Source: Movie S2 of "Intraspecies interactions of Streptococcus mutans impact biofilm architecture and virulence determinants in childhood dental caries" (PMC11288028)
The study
The authors take two S. mutans strains (genotypes G09 and G18) isolated from the same child with caries, grow them alone or together, and compare biofilm traits and colonization of Drosophila.

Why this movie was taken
To follow biofilm formation over time in live static cultures (Todd Hewitt broth + 1% sucrose, 37°C, 5% CO2). Three panels, left to right: G09 alone, G18 alone, and the mix (inoculated with equal volumes of each). The file is a slide-style video: a 12-hour transmitted-light part (labelled phase contrast; the paper calls it oblique illumination), then a 12-hour fluorescence part. G09 carries mCherry (red) and G18 carries GFP (green); these mark the strains. Methods give one z-stack per hour, with fluorescence projected from the bottom six 1 µm slices, and a camera field of about 320 by 285 µm. No clock or scale bar is visible in the first and last frames; cropping of the panels is unknown.

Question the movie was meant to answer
How does each strain build a biofilm over time, alone and together, and how are the two strains arranged in the mix?

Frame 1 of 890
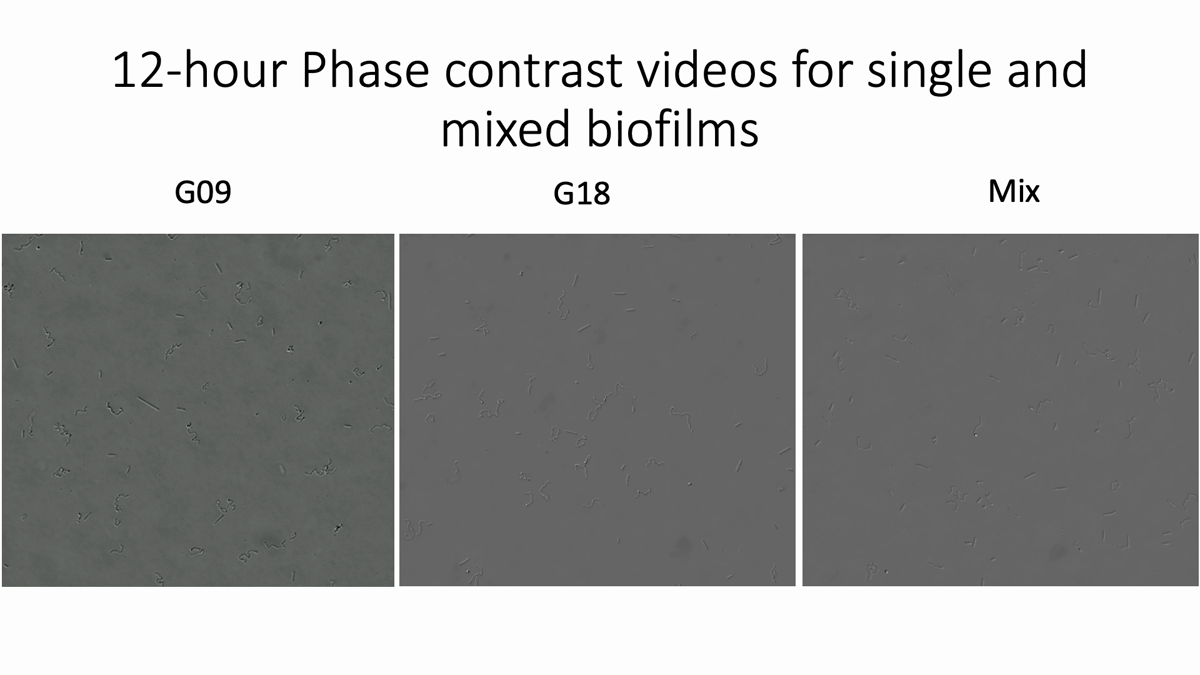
The biofilms are at their founding stage in all three cultures: scattered cells and chains lie at the surface with wide bare areas between them, and no microcolonies have formed. *Streptococcus mutans* normally divides into chains because daughter cells stay joined. From other work, its secreted glucosyltransferases turn sucrose into sticky glucans, which hold cells to the surface and to each other, while fermentation of the sugar releases the acid that dissolves enamel. The sucrose broth here should therefore feed both growth and matrix production, though glucan is not distinguishable in this unlabelled view.

The settled material comes in two forms, thin winding chains, some looped into small tangles, and short straight segments. Both occur in the mix, and each single-strain culture also contains some of each, so shape alone cannot assign a cell to G09 or G18. The straight pieces are mostly about 7–14 µm long, too long for one coccus, so they could be stiff chains, elongated cells, or rods that belong to neither strain.

Coverage is similarly sparse in the three panels, so later differences should reflect mainly growth, cohesion, retention and further settling. The experiment asks whether the two strains build differently alone, and whether together they intermingle, separate or outcompete one another; the strain-marking mCherry and GFP will be needed for that.

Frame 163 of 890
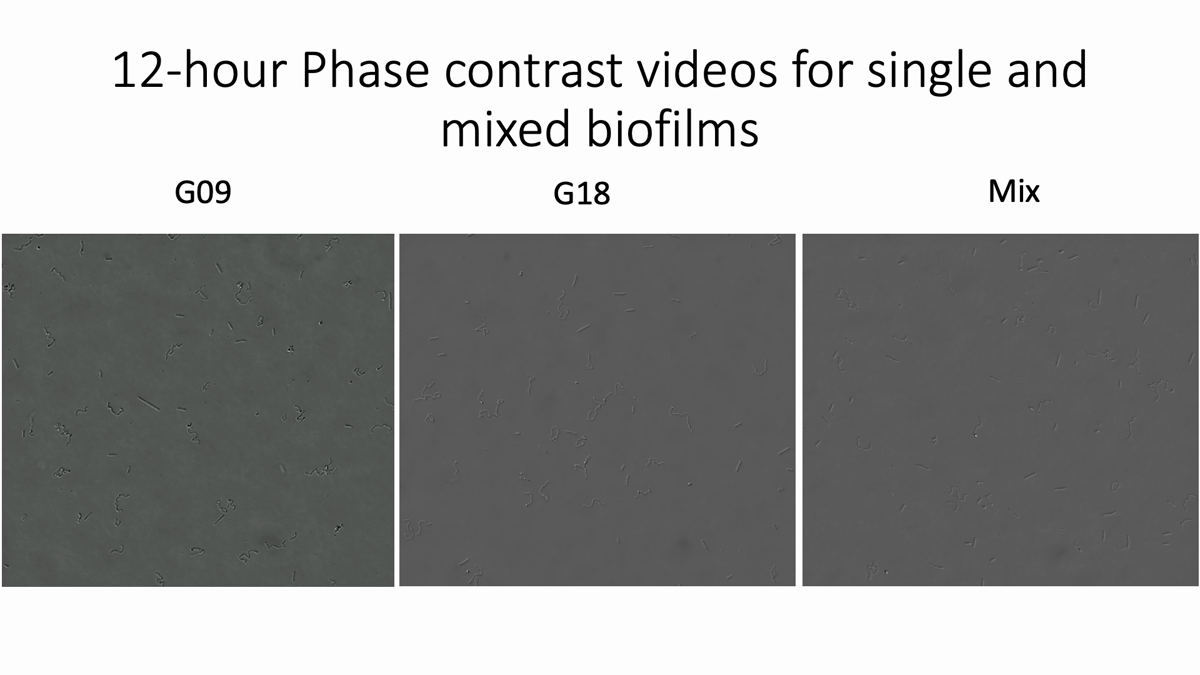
No biology happens in this interval: the same first picture of the three founding populations is still on show, only dimmer. Every winding chain, loop and short straight segment in G09, G18 and the mix keeps its exact place, length and bend.

Growing chains should lengthen and buckle as their cells divide, and none does. With one stack per hour and the first one held on screen, no culture time has been shown, so the stillness is not evidence of lag, of firm attachment, or of an advantage for either strain.

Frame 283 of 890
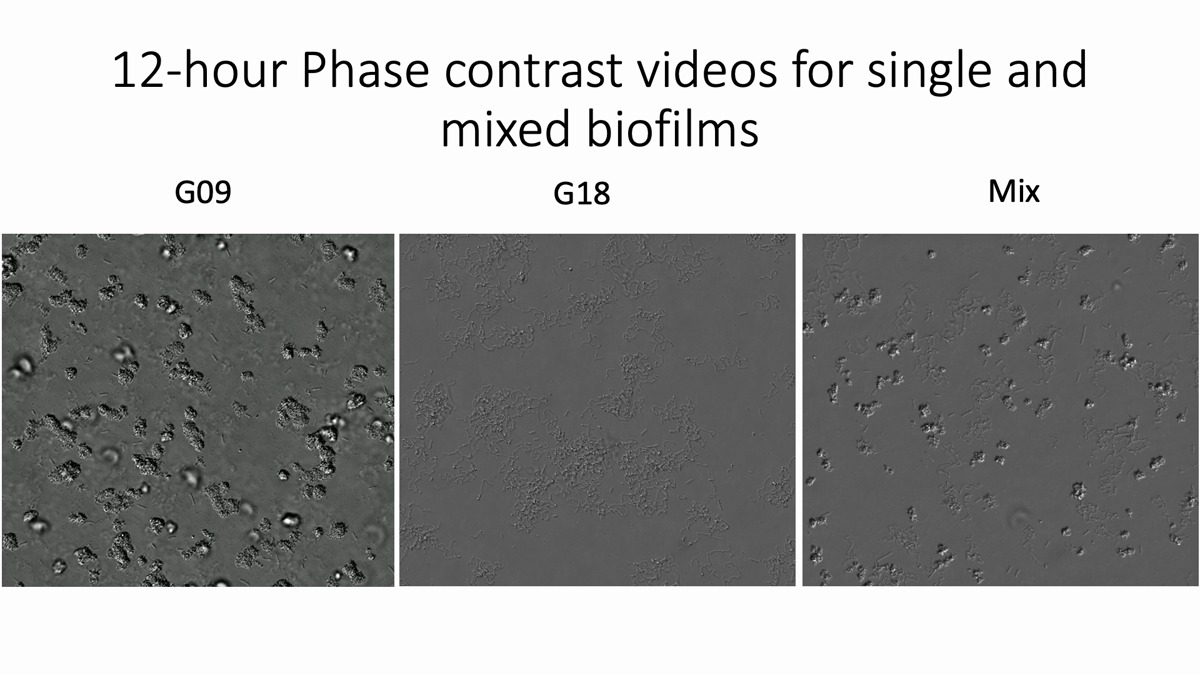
Both strains start to grow with the first new hourly picture (frame 193), and they pack their daughters differently. G09's winding chains thicken where they lie into compact, grainy microcolonies, still strung along the founder tracks. G18's chains lengthen, loop and tangle into loose, flat patches, with daughters linked end to end but not packed. From other work, *S. mutans* that makes GtfB, the enzyme for insoluble glucan, forms dense clusters in sucrose, while cells lacking *gtfB* grow as loose flat chains (PMC13101519). A difference in insoluble glucan between the strains is therefore a good guess; other adhesins could also explain it.

Cells also keep arriving: between the first two pictures, roughly two-fifths of G09's patches and a third of G18's appear where nothing lay before, probably settled from the broth. The short straight segments nearly all change place from picture to picture while the chains stay, so they are loosely held and found no colonies here.

The mix contains both forms, small dense clumps and lacy patches, suggesting that each strain keeps its own habit. Its clumps look smaller than in G09 alone mainly because G09 is one hour ahead at this frame. G09's bright out-of-focus clumps hold their places between pictures, so they are probably lodged aggregates or taller colonies.

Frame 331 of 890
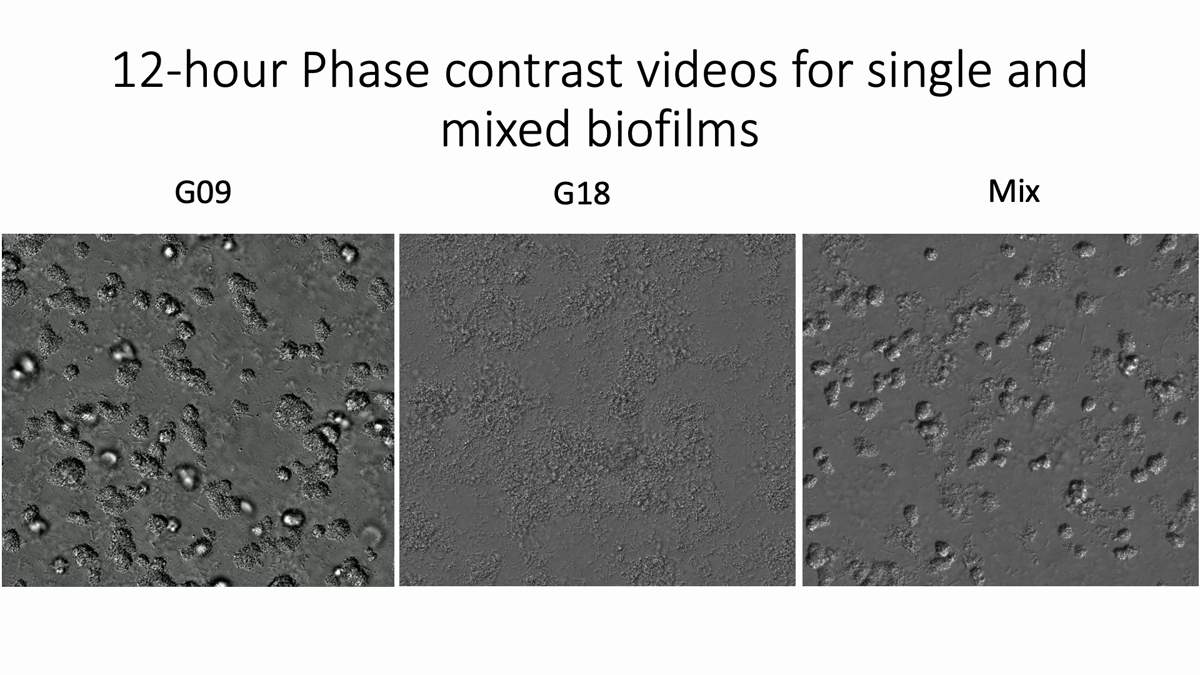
Both strains are growing in place, and their architectures diverge further. G09's microcolonies swell into rounder, grainy mounds that keep their positions, and close neighbours meet while wide gaps stay open, so new cells are mostly retained where they form. G18's patches instead extend and merge into a loose, low lawn over most of the surface, as expected if dividing chains lengthen and buckle outward with little packing.

In the mix, the compact clumps enlarge and round up while lacy patches fill in beside and around them, leaving more bare surface than in G18 alone. All three cultures have now reached the same hour, G18 and the mix having caught up one picture, and the mix's clumps are about as large as G09's alone but somewhat fewer. Equal size with fewer colonies is what a mixed inoculum with fewer founders of each strain would give, without inhibition of either; which strain forms which structure is still untested.

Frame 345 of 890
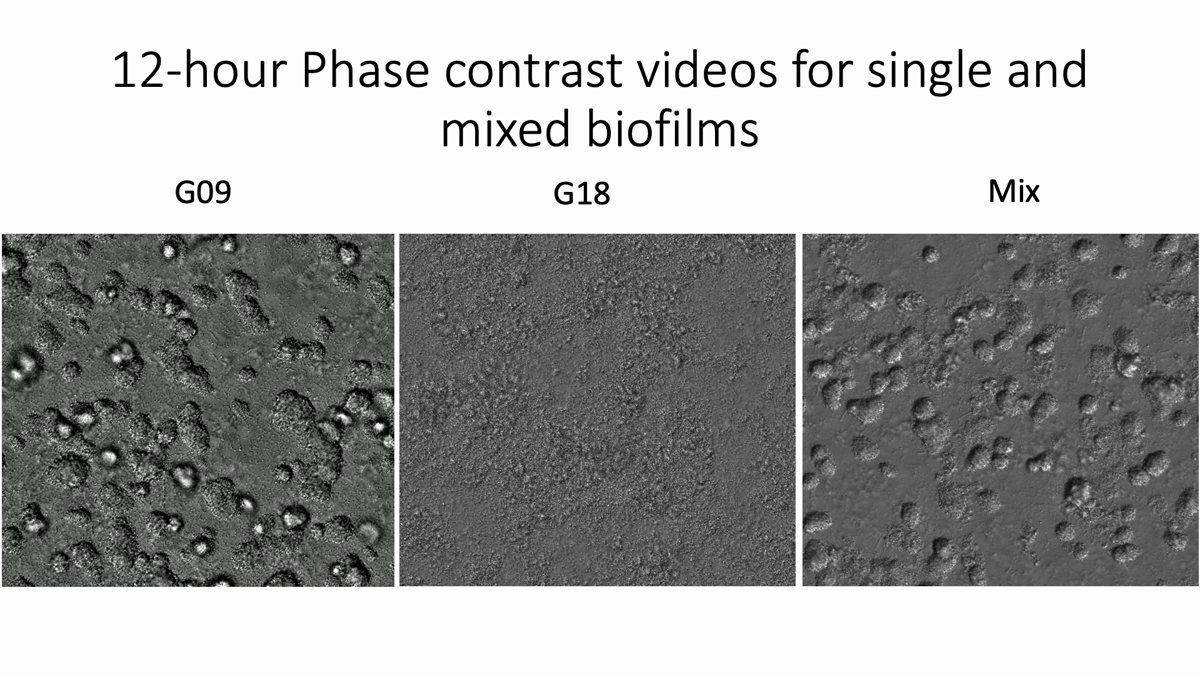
G09 keeps adding cells to existing mounds rather than visibly founding new colonies: the mounds broaden slightly without moving, and several neighbours press into continuous ridges while open gaps persist. Cohesive growth, probably with glucan holding daughters together, would produce this. The short straight segments between the mounds are now harder to see against a finer-grained background, which could be a thin layer of cells or matrix, or only a change in focus.

G18's patches lose their borders as the lawn closes over much of the remaining surface. It stays low and even, with no compact mounds, consistent with chains spreading sideways.

In the mix, the dense clumps become larger, rounder domes and some touch, while the lacy patches look less distinct. This view cannot tell whether the patches have slowed or are only shaded or overgrown, so it is not evidence of competition.

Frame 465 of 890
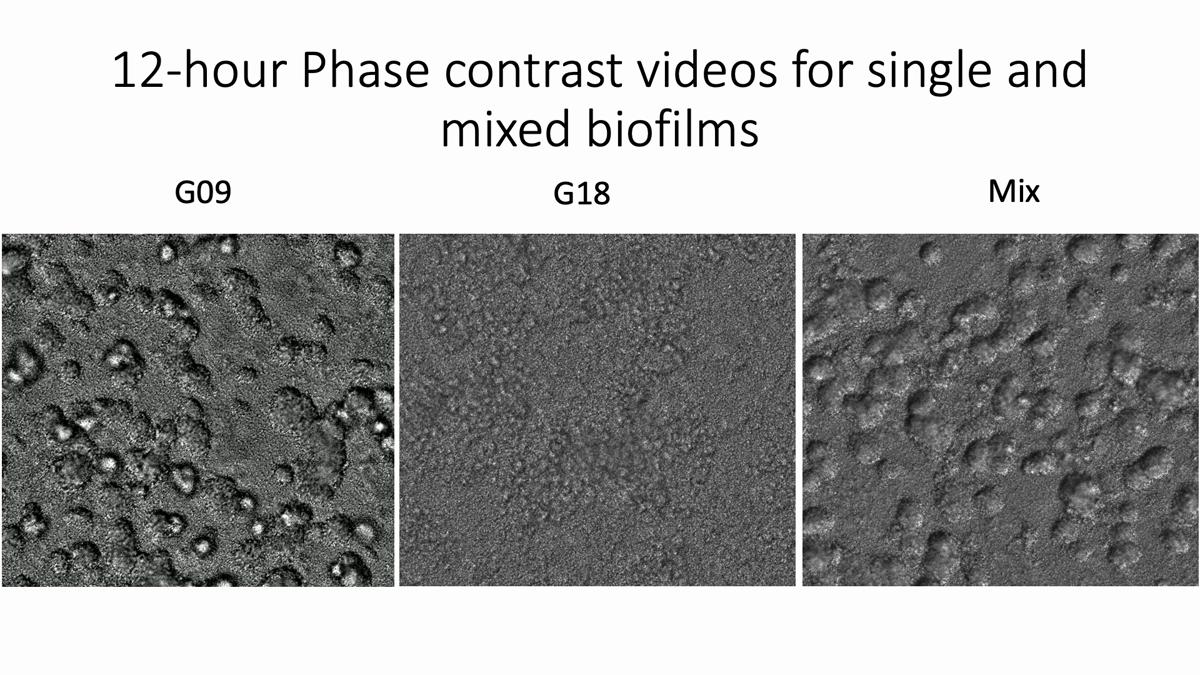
The biofilms are now filling the ground between their first colonies, so cover becomes nearly continuous in all three cultures. In the mix, the domes broaden and fuse with neighbours while a fine-grained layer spreads across formerly smooth gaps and erases the borders of the lacy patches. G09's mounds hold their places and gain little width in this view, but the surface between them grows distinctly grainier. G18's lawn closes, with only low, uneven clusters on it.

Much of the grain in the gaps keeps its pattern from one hourly picture to the next, which favours a thin attached layer of cells over a focus change or drifting cells. Settling from the broth, as seen earlier, or spread from the colonies could supply it; its strain in the mix is unknown.

Change slows through the interval: early on the surfaces of mounds and lawn are remade each hour, while by the end each new picture closely resembles the last. New pictures keep arriving, so the slowing is real. Falling pH and spent sugar are likely reasons, but neither is measured.

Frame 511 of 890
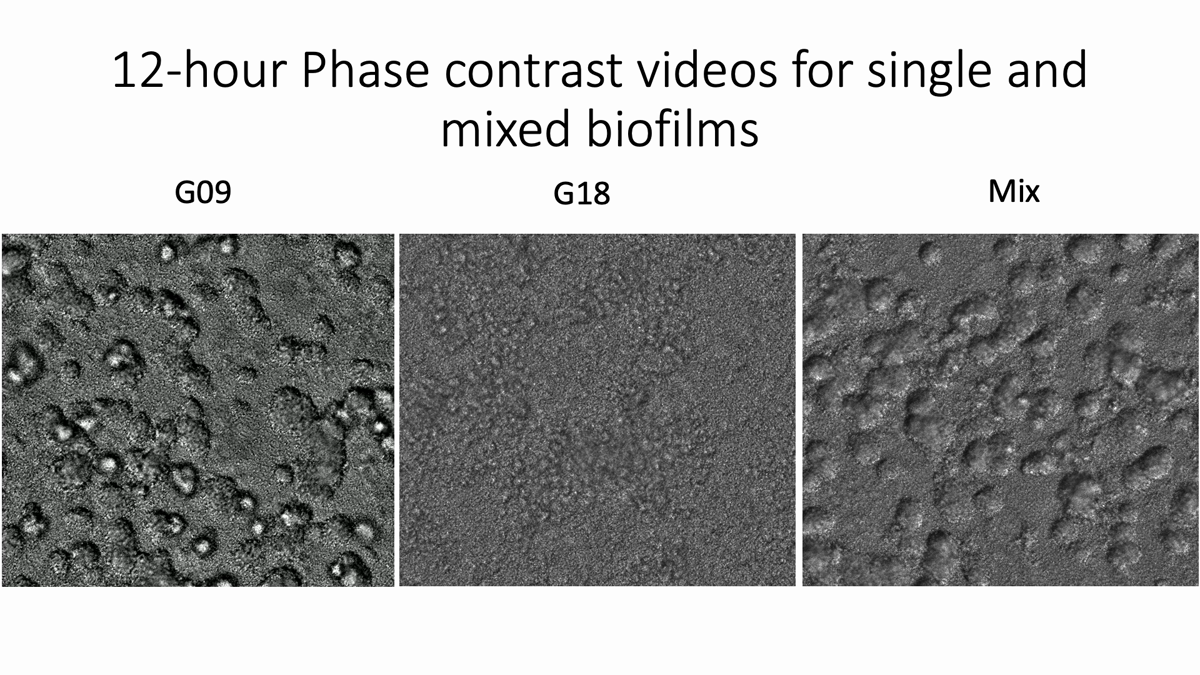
The three biofilms hold the architectures they had already built: G09's mounds, G18's low lawn, and the mix's domes set in a fine-grained layer all keep their positions and outlines. New hourly pictures arrive in every culture, yet their texture almost repeats the previous one, so remodelling near the focal plane has almost stopped. In the mix, a few domes gain slightly stronger relief, too little to separate from a change in focus or contrast.

No colony visibly detaches, slides or collapses, so the attached cells stay cohesive, probably through glucan and cell-to-cell adhesion, although still broth puts little shear on them. Sideways growth may have stalled because the surface is crowded, or because acid has accumulated and sugar has run low. Upward growth would be hard to see in this view, so the plateau applies to the spread of the biofilm and not to its total mass. Which strain forms the domes and which fills between them in the mix remains open until mCherry and GFP are shown.

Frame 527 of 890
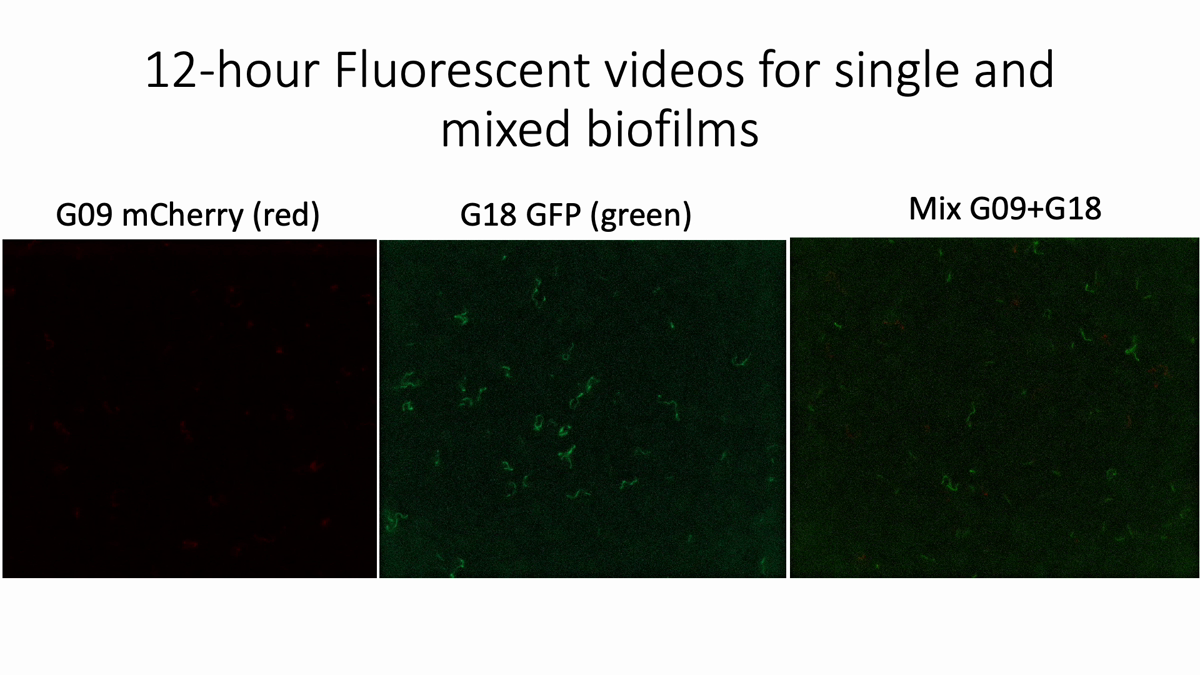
The movie returns to the founding stage, now with strain markers: these are the same fields at the same hour as the first transmitted-light picture, so the disappearance of the biofilms is a restart and not dispersal. G18's thin, winding chains carry GFP, and G09's winding chains carry a much fainter mCherry. In the mix, separate GFP and mCherry chains lie scattered among one another with no obvious mixed clumps, so the strains seem to have settled independently and each later colony could begin from one strain.

Weak mCherry need not mean fewer G09 cells: expression, display settings or slow maturation could cause it, since both fluorophores need oxygen to mature and mCherry may still be accumulating. G18's GFP-bearing chains cover roughly a third as much area in the mix as alone, as expected if the mixed inoculum holds fewer G18 founders.

The short straight segments carry little of either marker: most are near background in G18 alone and in G09 alone, where the chains are clearly labelled. They are therefore probably not ordinary cells of either strain, and could be unlabelled or dead rods, perhaps from the medium. Which strain builds the domes remains untested.

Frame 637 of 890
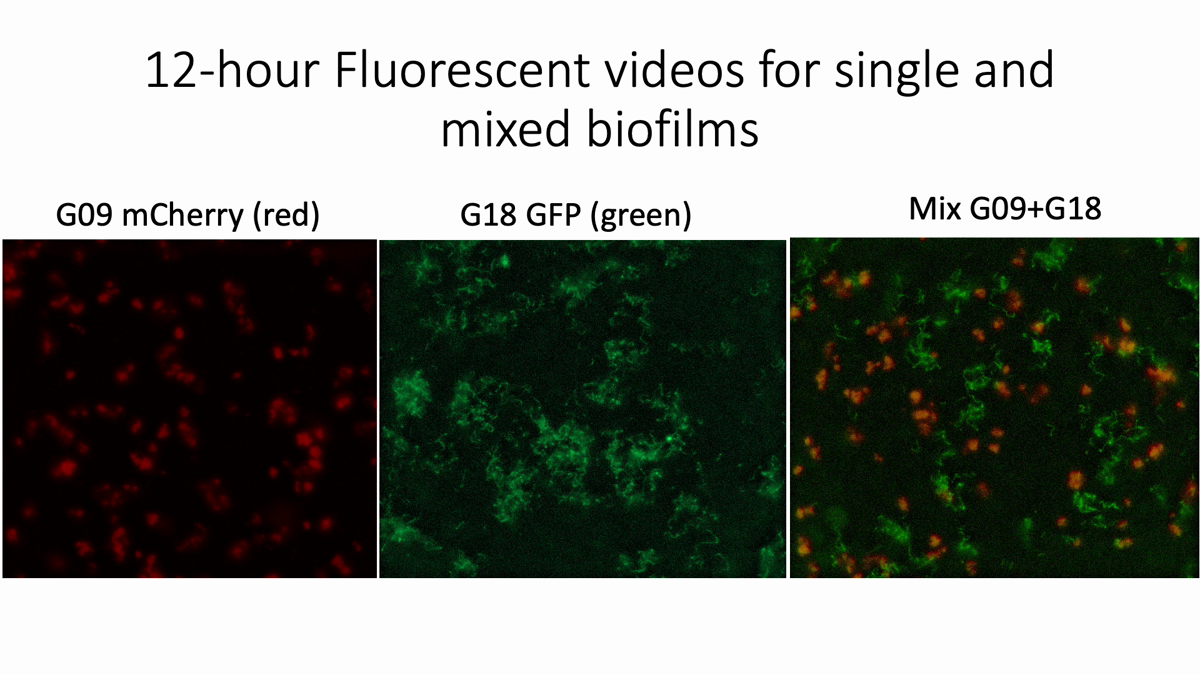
The strain markers now settle who builds what: G09 makes the compact mounds and G18 the lacy patches, and each keeps that habit in the mix. Over three hourly pictures, G18's GFP chains lengthen and coil into loose, expanding tangles that begin to merge, their labelled area growing about tenfold in G18 alone, while G09's mCherry spots swell into discrete clumps about 8 µm across with dark gaps between them.

In the mix, G09 clumps and G18 tangles interleave and often touch but remain mostly separate domains, as expected if each grows from its own founders and keeps its daughters. G09 forms many colonies here, so its faint start did not mean it was scarce, and its clumps are the same size as in G09 alone. Its brightening probably combines more cells per clump with mCherry accumulation.

Many mixed clumps also carry signal in the GFP channel. G18 cells on or within them could cause this, but so could bleed-through or autofluorescence, and projecting several slices can superimpose separate layers. Neither strain visibly excludes the other.

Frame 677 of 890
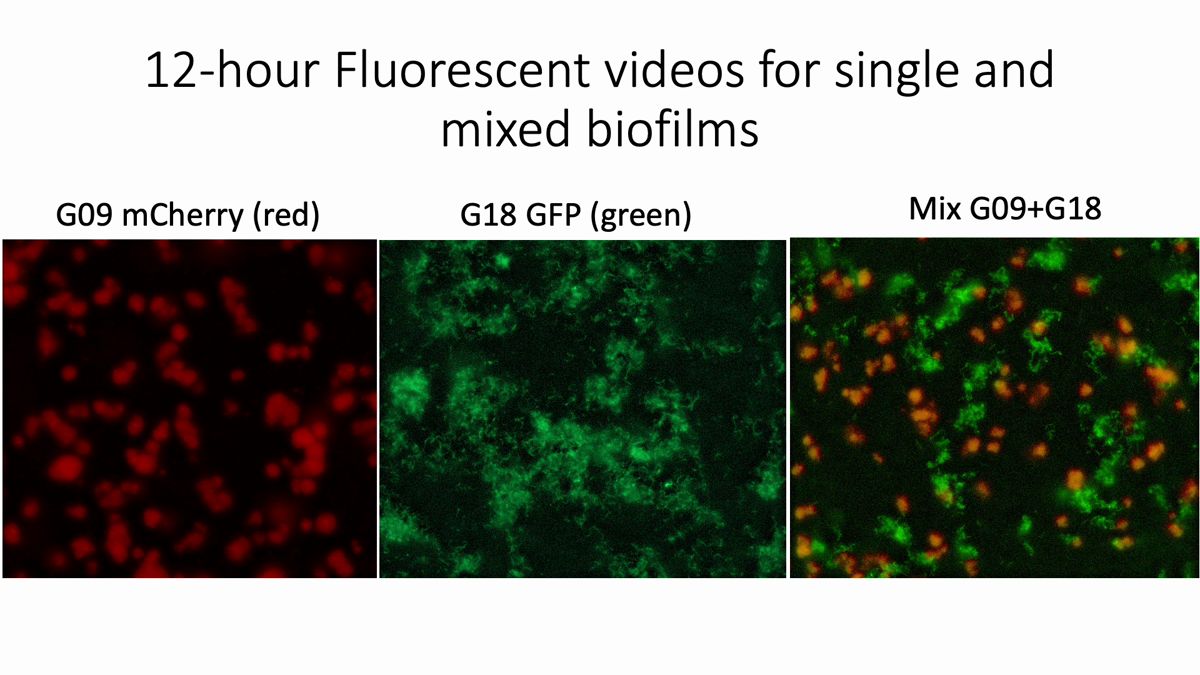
G09 and G18 keep expanding from their own founders, each by its own mode of packing. In G09 alone, the mCherry clumps stay in place and swell over two hourly pictures from about 8.5 to 13 µm across; close neighbours fuse into lobed masses while the gaps gain few new foci. That fits daughters held by glucan or cell-to-cell adhesion, though blur from taller mounds probably adds to their apparent width. The grainy layer inferred between mounds earlier has no clear mCherry counterpart yet.

G18's chains fill in their tangles and join patches into a hazier mesh, roughly doubling their labelled cover in one hour while leaving large gaps.

In the mix, G18 tangles thicken alongside and around G09 clumps, yet the two remain an interlocking mosaic. G09's clumps look smaller than in the single culture only because the mix is shown one hour earlier at this frame; at the same hour both are about 10 µm across, so sharing the dish with G18 has not slowed their growth.

